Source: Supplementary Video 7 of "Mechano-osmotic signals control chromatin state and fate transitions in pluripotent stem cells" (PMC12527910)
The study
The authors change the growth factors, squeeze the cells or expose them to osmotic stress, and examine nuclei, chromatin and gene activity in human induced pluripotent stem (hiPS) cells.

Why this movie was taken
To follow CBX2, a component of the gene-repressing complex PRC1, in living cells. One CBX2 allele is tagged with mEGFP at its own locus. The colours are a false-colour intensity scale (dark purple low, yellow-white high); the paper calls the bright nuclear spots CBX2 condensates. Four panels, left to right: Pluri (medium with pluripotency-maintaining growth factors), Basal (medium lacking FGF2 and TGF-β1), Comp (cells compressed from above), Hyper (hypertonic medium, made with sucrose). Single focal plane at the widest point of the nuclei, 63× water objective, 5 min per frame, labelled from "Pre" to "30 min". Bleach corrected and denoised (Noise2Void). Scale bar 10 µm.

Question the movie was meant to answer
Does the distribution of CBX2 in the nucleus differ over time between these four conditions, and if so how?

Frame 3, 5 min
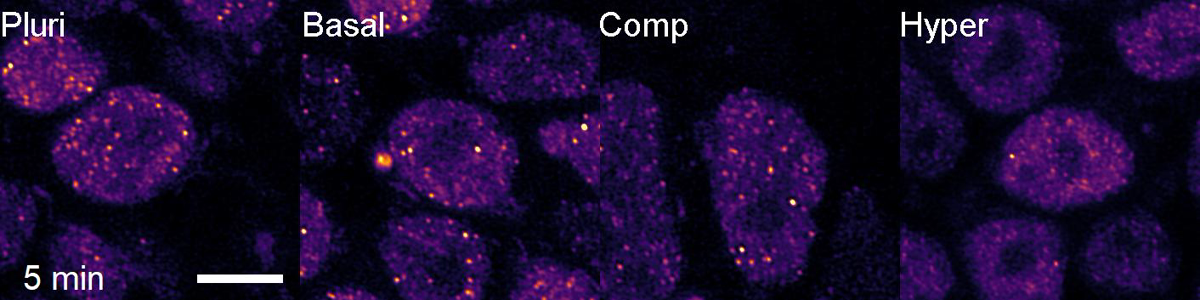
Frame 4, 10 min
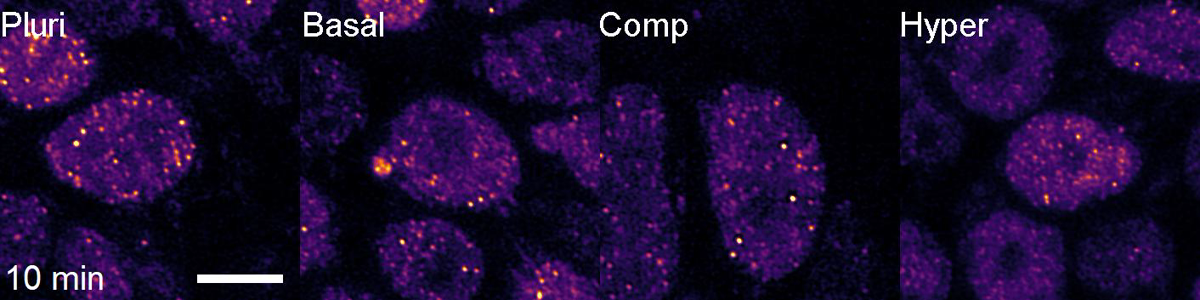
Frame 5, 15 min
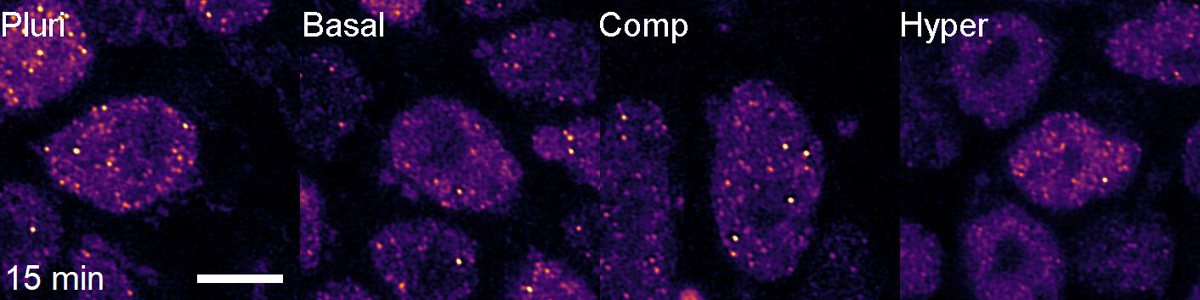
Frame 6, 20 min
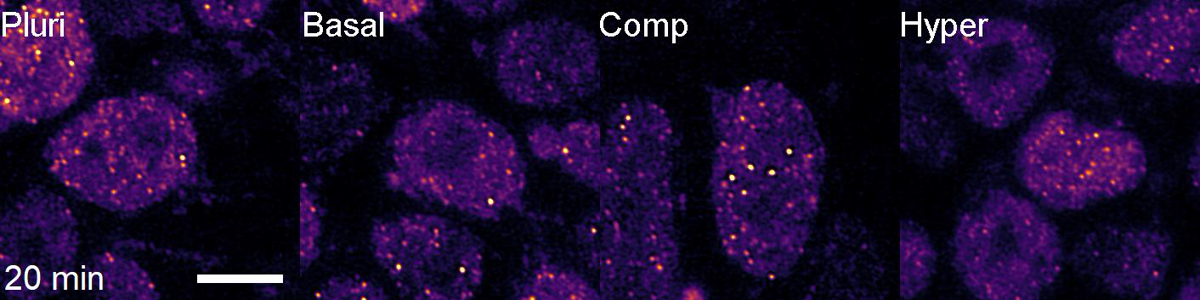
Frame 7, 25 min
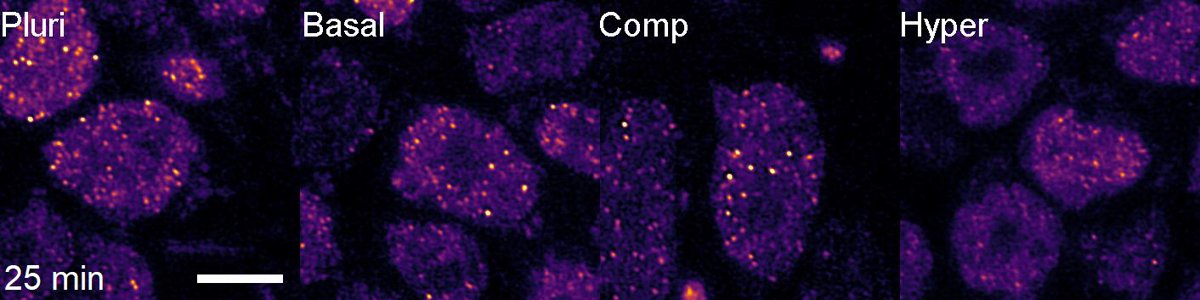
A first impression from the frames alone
CBX2 condensates re-form during hypertonic stress while the nucleus is still shrunken. Seen: distinct foci fall from about 27 to 7 at 0 min, return as faint grains at 5 min, rise to about 19 at 10 min, plateau at 15-25 min, and at 30 min strong ones are about as common as before. The profile is then still about a fifth smaller and notched. The background mentions no wash-out, so the stress is presumably sustained. Inference: shrinkage alone does not set the condensed fraction. An adapting variable such as ion content, organic osmolytes, chromatin state or CBX2 modification may reset the threshold. The stepwise course (collapse, fast partial return, plateau, later strengthening) hints at more than one process. One nucleus and one plane limit this.

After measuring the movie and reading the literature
Polycomb spots fade, then return, during osmotic stress
When stem cells are put in sucrose medium, the bright nuclear spots of the gene-silencing protein CBX2 fade in 3 of 3 nuclei measured and then return at least partly within half an hour, which the authors already report and plot; in only 1 of the 3 is the nucleus clearly still small by then.

What cannot be tested comes first: this movie has one plane, so neither 3D nuclear volume nor the total number of foci per nucleus can be measured, and the claim that condensates recover independently of volume needs both.

CBX2, a subunit of the Polycomb repressor PRC1, collects in bright nuclear foci. In the central Hyper nucleus strong foci run 19, 6, 5, 12, 13, 15, 10, 19 from Pre to 30 min, and the fraction of signal in foci falls from 0.225 to 0.140 before rising again, while the profile drops from 173 to 134 µm² and ends at 132 µm². Collapse occurs in 3 of 3 measured Hyper nuclei and partial return in 3 of 3; 2 of 3 reach their Pre level by 30 min. The central Pluri and Basal nuclei show no collapse.

Several measurements narrow this. Persistent shrinkage is clear in 1 of 3 nuclei; the neighbours' rough outlines partly rebound. The 30-min frame is the sharpest, and blurring it to about the Pre edge width lowers its fraction from 0.258 to 0.150, so complete recovery is not secure; at 10 min, with edge width matched to Pre, the fraction is 0.207. The lower nucleus stays below its Pre level. The proposed plateau and late strengthening are not supported, because the paper's average of 146 nuclei rises smoothly.

Could shrinkage merely hide unchanged foci? In a simulation, squeezing a nucleus to 40% volume lowers contrast as much as seen in the central nucleus, but leaves the fraction in foci nearly constant, unlike the observed 38-56% fall. Crowding probably exaggerates the collapse.

The source paper already reports the main event. Its text describes dissolution then reassembly, Fig. 5d shows this nucleus with arrows and plots recovery to about 0.94, and the replies to two reviewers repeat it. Extended Data Fig. 2c separately shows volume staying near 150 from about 420 µm³ through 30 min of shock. Joined, these curves favour the first reader's inference, but buffer for CBX2 imaging was diluted 1:20, so doses may differ, and mixing or partial volume recovery remains a live rival.

The nearest precedent outside the paper is HeLa cells restoring crowding almost fully despite partial volume recovery (PMC11581439). Any cause, such as ions, crowding or phosphorylation, is untested here.

Verdict: real and already published. What remains is an idea, volume-independent adaptation, resting on one clear nucleus plus two separate curves in the paper.

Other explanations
1. Partial volume recovery or medium mixing: 0 min catches an overshoot and foci follow the relaxing nucleus. For: neighbour profiles round up and partly rebound; diluted buffer. Against: the central profile stays small; volume stays low in the separate experiment. About 30%.

2. Optical crowding plus histogram matching. For: a simulation with no dissolution lowers normalised contrast to 0.63 of its start at 40% volume, equal to the central nucleus's own drop (0.208 to 0.130). Against: the fraction in foci stays nearly unchanged in the simulation (0.285 to 0.277), whereas it falls 38-56% in the nuclei. The simulation has no noise and assumes ideal optics. Sole cause about 10%; likely exaggerates the collapse.

3. Plane or focus change. For: nucleolar voids appear in all three nuclei at 0 min; the central void later fades; the upper edge softens slightly at 0 min; 30 min is the sharpest frame and loses its excess when blurred. Against: the central edge is almost unchanged at 0 min; the lower edge is not softer at 0 min; neighbours keep their voids while foci return; pooled curve agrees. Sole cause about 5%; probable for the 30-min jump.

4. Denoising or bleach correction making grains: Pluri and Basal, processed alike, show no such course. Unlikely.

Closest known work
Nearest: PMC12527910 (source, opened): same dissolution and reassembly, same cell, 146 nuclei. What is left as new is only relating the return to persistent shrinkage, clear here in 1 nucleus.
- PMC11581439 (opened, passages): HeLa cells under moderate hypertonicity recover crowding almost fully in 60 min despite partial volume recovery. Same kind of uncoupling; cytosolic EGFP anisotropy, not CBX2.
- PMC12767365 (preprint, opened, passages): under sorbitol, chromatin loops are disrupted within 10 min and begin to re-establish from 3 h. Slower; no Polycomb foci.
- PMC10366532 (opened, passages): PRC1-dependent clustering reversibly disrupted by 1,6-hexanediol; reversal after removal, not during stress.
- PMC8467775 (abstract only): proteasome foci form under hyperosmotic stress and disperse on return to isotonic medium; opposite sign.
- PMC11451594 (preprint of the source; found, not opened).

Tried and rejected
- Defocus as the cause of the 0-min loss: rejected for the central nucleus (edge 1.04 to 1.09 µm).
- Full recovery at 30 min: I first took this at face value; the blur test added on re-check does not support it securely.
- Pure concentration of unchanged foci: simulated, rejected as sole cause.
- Processing trend: the Pluri and Basal nuclei show no collapse.
- Multi-step recovery: not in the pooled curve; last step confounded by focus.
- Threshold areas of the upper neighbour included the text label; replaced by text-masked ellipse fits, still noisy, and failing on the notched central nucleus at 25 min (103 v 123 µm²).
- My first title said "salt-free", which was wrong wording and is removed.
- One call failed on an import.

